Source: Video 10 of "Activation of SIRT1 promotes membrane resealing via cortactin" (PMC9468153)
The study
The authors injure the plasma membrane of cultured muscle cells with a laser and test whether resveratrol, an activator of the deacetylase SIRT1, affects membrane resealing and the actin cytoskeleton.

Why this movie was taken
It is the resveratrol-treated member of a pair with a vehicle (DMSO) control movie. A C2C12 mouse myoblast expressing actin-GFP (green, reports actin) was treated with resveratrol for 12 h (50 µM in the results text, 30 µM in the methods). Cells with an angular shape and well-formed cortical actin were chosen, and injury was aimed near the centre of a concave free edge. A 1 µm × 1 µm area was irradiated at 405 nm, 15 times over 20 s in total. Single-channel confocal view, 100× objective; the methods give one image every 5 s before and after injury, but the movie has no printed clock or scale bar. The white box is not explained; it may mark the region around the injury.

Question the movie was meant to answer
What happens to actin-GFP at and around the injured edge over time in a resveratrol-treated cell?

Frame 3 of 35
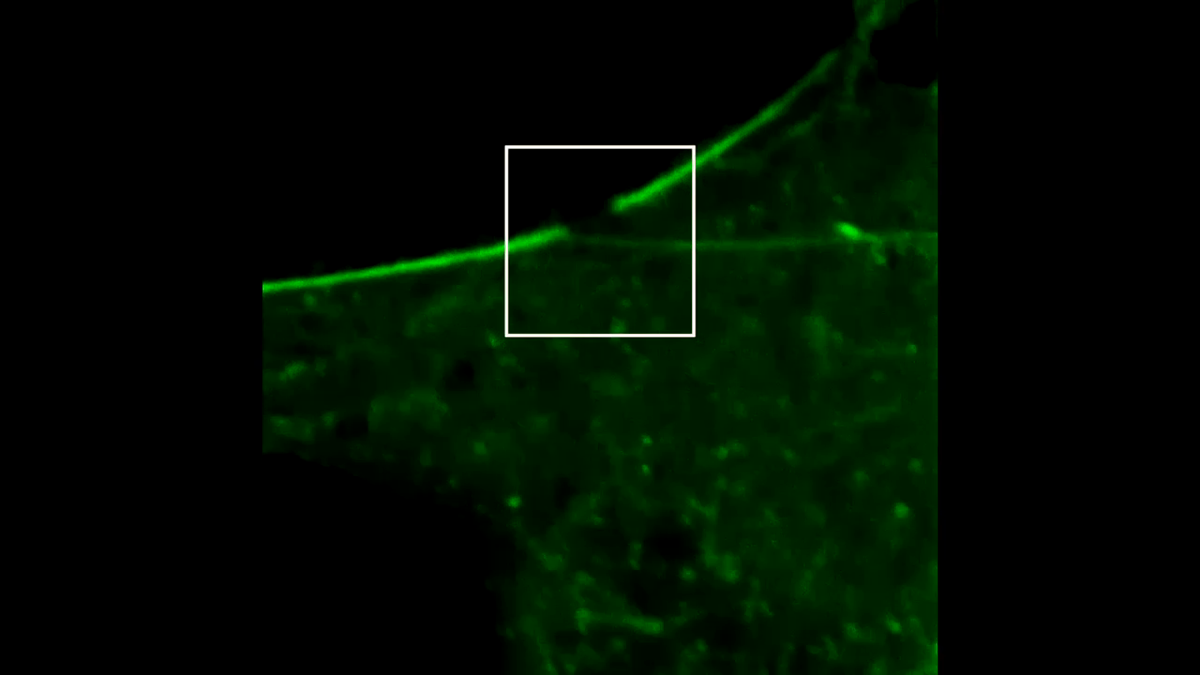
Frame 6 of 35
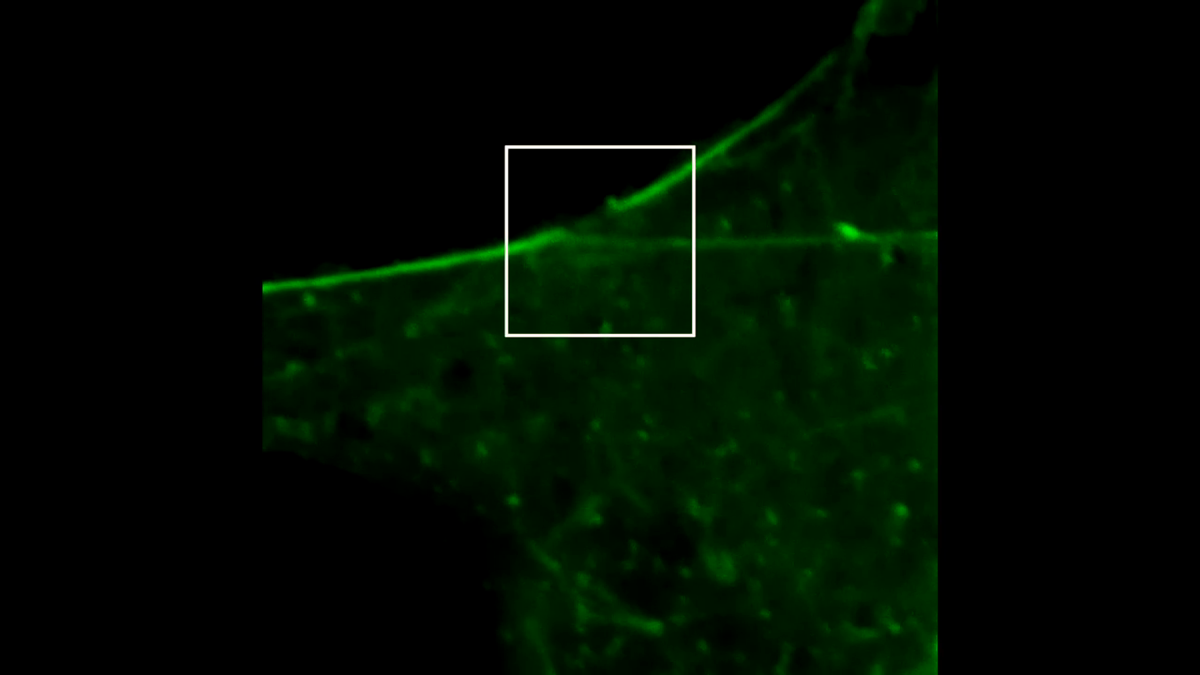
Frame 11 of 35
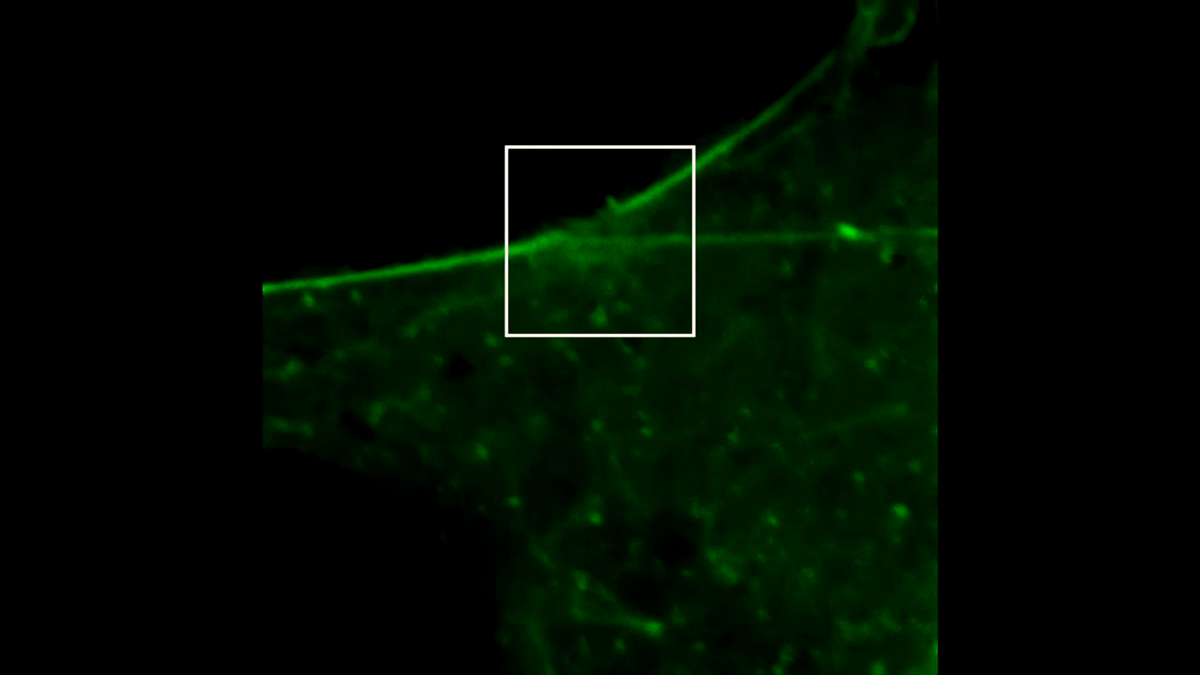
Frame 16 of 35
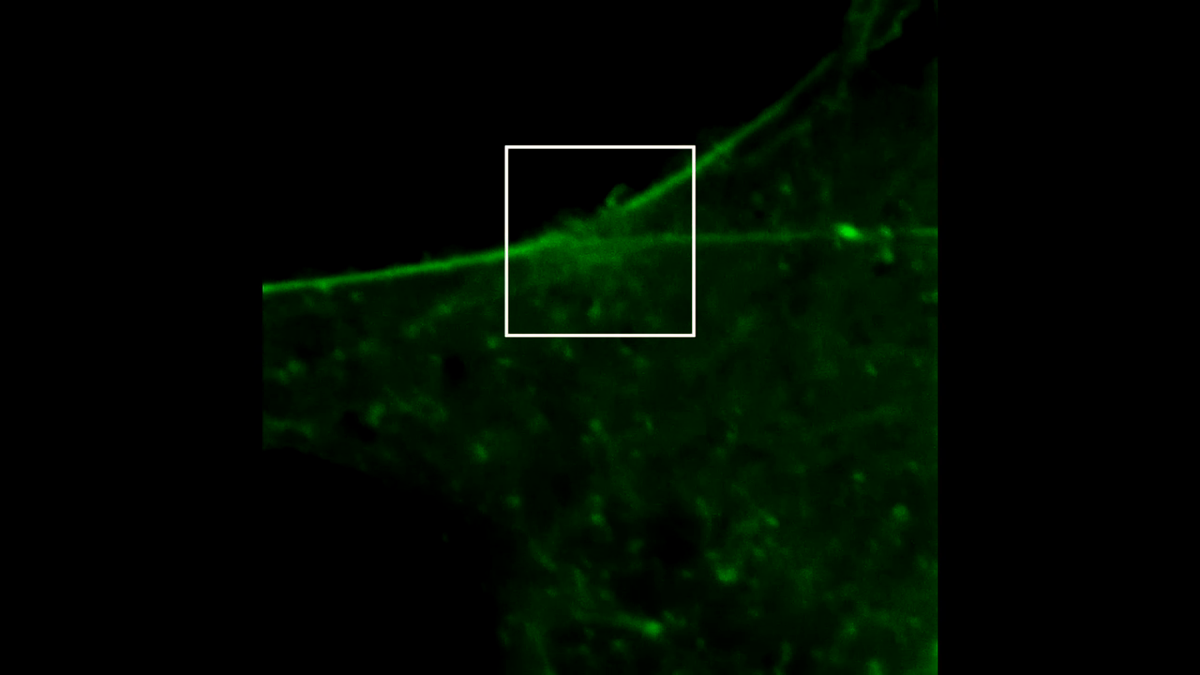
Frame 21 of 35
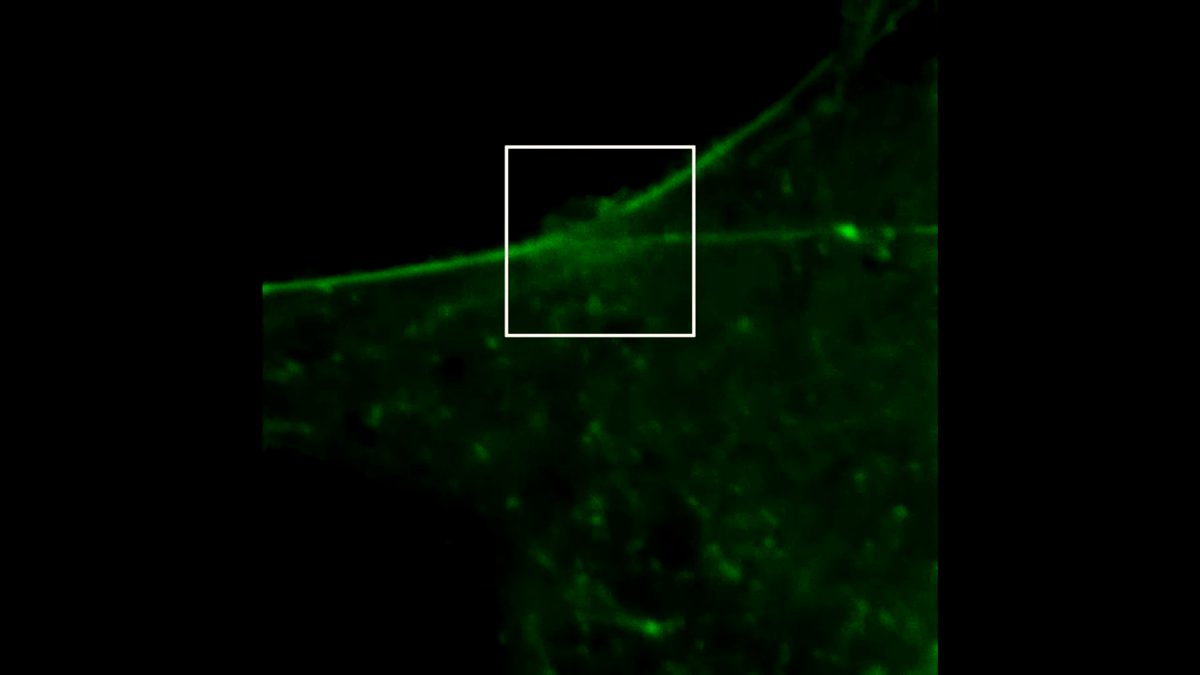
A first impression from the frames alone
Repair actin builds along a pre-existing inner fibre and off-centre to the gap. After injury actin-GFP gathers first around and just below the inner fibre (from about frame 6), as streaks roughly parallel to it (frames 7-12). It forms neither a ring nor a plug centred on the gap. It spreads outward to the injured edge later (frames 11-16), peaks at about twice the nearby cytoplasm (frames 18-20), and clearly disperses only in the last frames while the fibre keeps its contrast. Inference: the fibre may act as a scaffold or as a mechanically loaded template for assembly, so local architecture could decide where repair actin forms. Alternatives are a laser focus below the edge, calcium spread centred there, or gathering of existing filaments by flow. The companion movie, probably the vehicle control, builds no comparable patch, but it is one cell.

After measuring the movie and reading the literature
Repair actin forms beside an inner fibre
In one of one resveratrol-treated muscle cells, actin signal builds about 1 µm inside a laser cut and lies roughly along an existing inner fibre, but two of two other cells with a fibre beneath the cut build no such patch, so a fibre alone does not explain it.

The tests that a fibre effect needs cannot be run here: there is no second resveratrol-only cell, no vehicle cell cut at a fibre junction, and no way to separate new assembly from gathering. What follows describes one cell.

A laser cut through the thick actin cable at the edge of this myoblast is followed by a clear build-up of actin-GFP inside the cell. Corrected for loss of brightness, signal 20-44 px below the gap rises from about 1 to just over 3 times distant cytoplasm by frame 20, then fades. It exceeds the pre-injury level, so it is not just bleach recovery.

The patch is neither a ring nor centred on the gap. It sits about 25 px inside it (about 1 µm by my scaling from Fig. 3a), is shifted towards the stump that the fibre joins, and lies close to the fibre direction instead of the wound edge. Alignment and shift persist when the fibre itself is masked. A simulated wound-centred source with a bleached core reproduces the depth, but neither the alignment nor the shift. The depth is therefore ordinary; the orientation is what remains.

Several results go against the first reader. Signal does not start at the fibre and reach the edge later: the edge was bleached in frame 3, and all strips inside the cell reach half of their rise at frames 6-7. Only material outside the old edge is late, like the protrusions of Fig. S5. Near the wound the region below the fibre gains more than the fibre (+1.73 against +1.55), and the peak lies deeper than it.

Two of two other cells with an inner fibre beneath the wound, Videos 9 and 15, build no patch. A fibre is therefore not sufficient. Their fibres run parallel to the edge rather than joining the cut cable, Video 9's was bleached, and neither had resveratrol, so a role for a cut junction stays open at about 18%.

The best reading is the known actin response beneath an injured membrane, reported by the paper as stronger with resveratrol (n = 10), with its outline biased by local filaments through an untested cause. Fig. 3a appears to show this very cell with the laser on the cortex at mid-gap, which makes a deep laser focus unlikely. The authors' semicircle may miss the deeper part of the patch; that is inference. Uniform enrichment without a ring is known in HeLa cells, and actin beneath a repair cap in muscle. What is left as new is the orientation and sideways shift in one cell.

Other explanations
1. Fibre as scaffold or loaded template (first reader): about 20%. For: alignment with the fibre masked, shift to the junction, tail along the fibre. Against: peak off the fibre, no earlier onset at the fibre, and 0 of 2 other fibre-bearing cells. Those fibres run parallel to the edge and do not join the cut cable, Video 9's was bleached, and neither cell had resveratrol.
2. Bleached core makes an edge-centred response look deeper: explains the depth, about 10% as the full cause. Against: it predicts angle -30 and no sideways shift.
3. Contractile flow or collapse of existing filaments: about 7%. Against: fibre y at x=740 moves only from 243 to 238 by frame 9. Not excluded; needs photoactivation.
4. Laser focus below the edge: about 3%. Fig. 3a marks the laser on the cortex at mid-gap; true beam depth is unverified.
5. Focus change or thickening: not separately testable in one plane; distant spots stay visible, so a global shift is unlikely.

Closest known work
Nearest opened: PMC9468153 (source): same accumulation under the membrane, and Fig. 3a appears to show this cell. Left as new: only the orientation and sideways shift of the patch, in one cell.
PMC6636100 (opened, first part): laser-wounded HeLa cells; uniform F-actin enrichment without ring or zones (n = 37). Same: no ring. Differs: 11 µm basal wounds, uniform rather than elongated and offset.
PMC8509258 (review, passages read): in muscle, F-actin gathers in a zone beneath the annexin A6 repair cap within 14 s. Same: actin inside the wound. Differs: no inner fibre role in the passages read.
PMC11118565, PMC3749209, PMC3711034 (abstracts only): zyxin, paxillin and repair complexes at damaged or strained stress fibres; a lead for a template, no membrane wound in the abstracts.
PMC5140269 (abstract only): calcium influx triggers INF2 actin at the ER while cortical actin disassembles; a lead for deep actin, but cell-wide.

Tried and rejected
'Fibre first, edge later': not supported by strip time courses. Frame 3 alone as baseline: laser bleaching makes edge recovery look like assembly. Depth as evidence for the fibre: rejected, since a simulated wound-centred source with a dark core gives the same depth. Red/blue pairs beyond x=700 in difference maps: mostly fibre displacement, so the ridge was tracked. First control run failed on a file name, repeated. Positive check: the strip measure that finds threefold gain here finds none in Videos 9, 15 and 18. In Video 12 the strips rise or fall with edge retraction and were not used. Needed but not possible: a second Rsv-only cell, a cut junction in a vehicle cell, Rsv cells without a fibre, a calcium reporter, photoactivatable actin. Searches found no direct report of an inner fibre guiding repair actin, but cover only titles and abstracts of open papers.

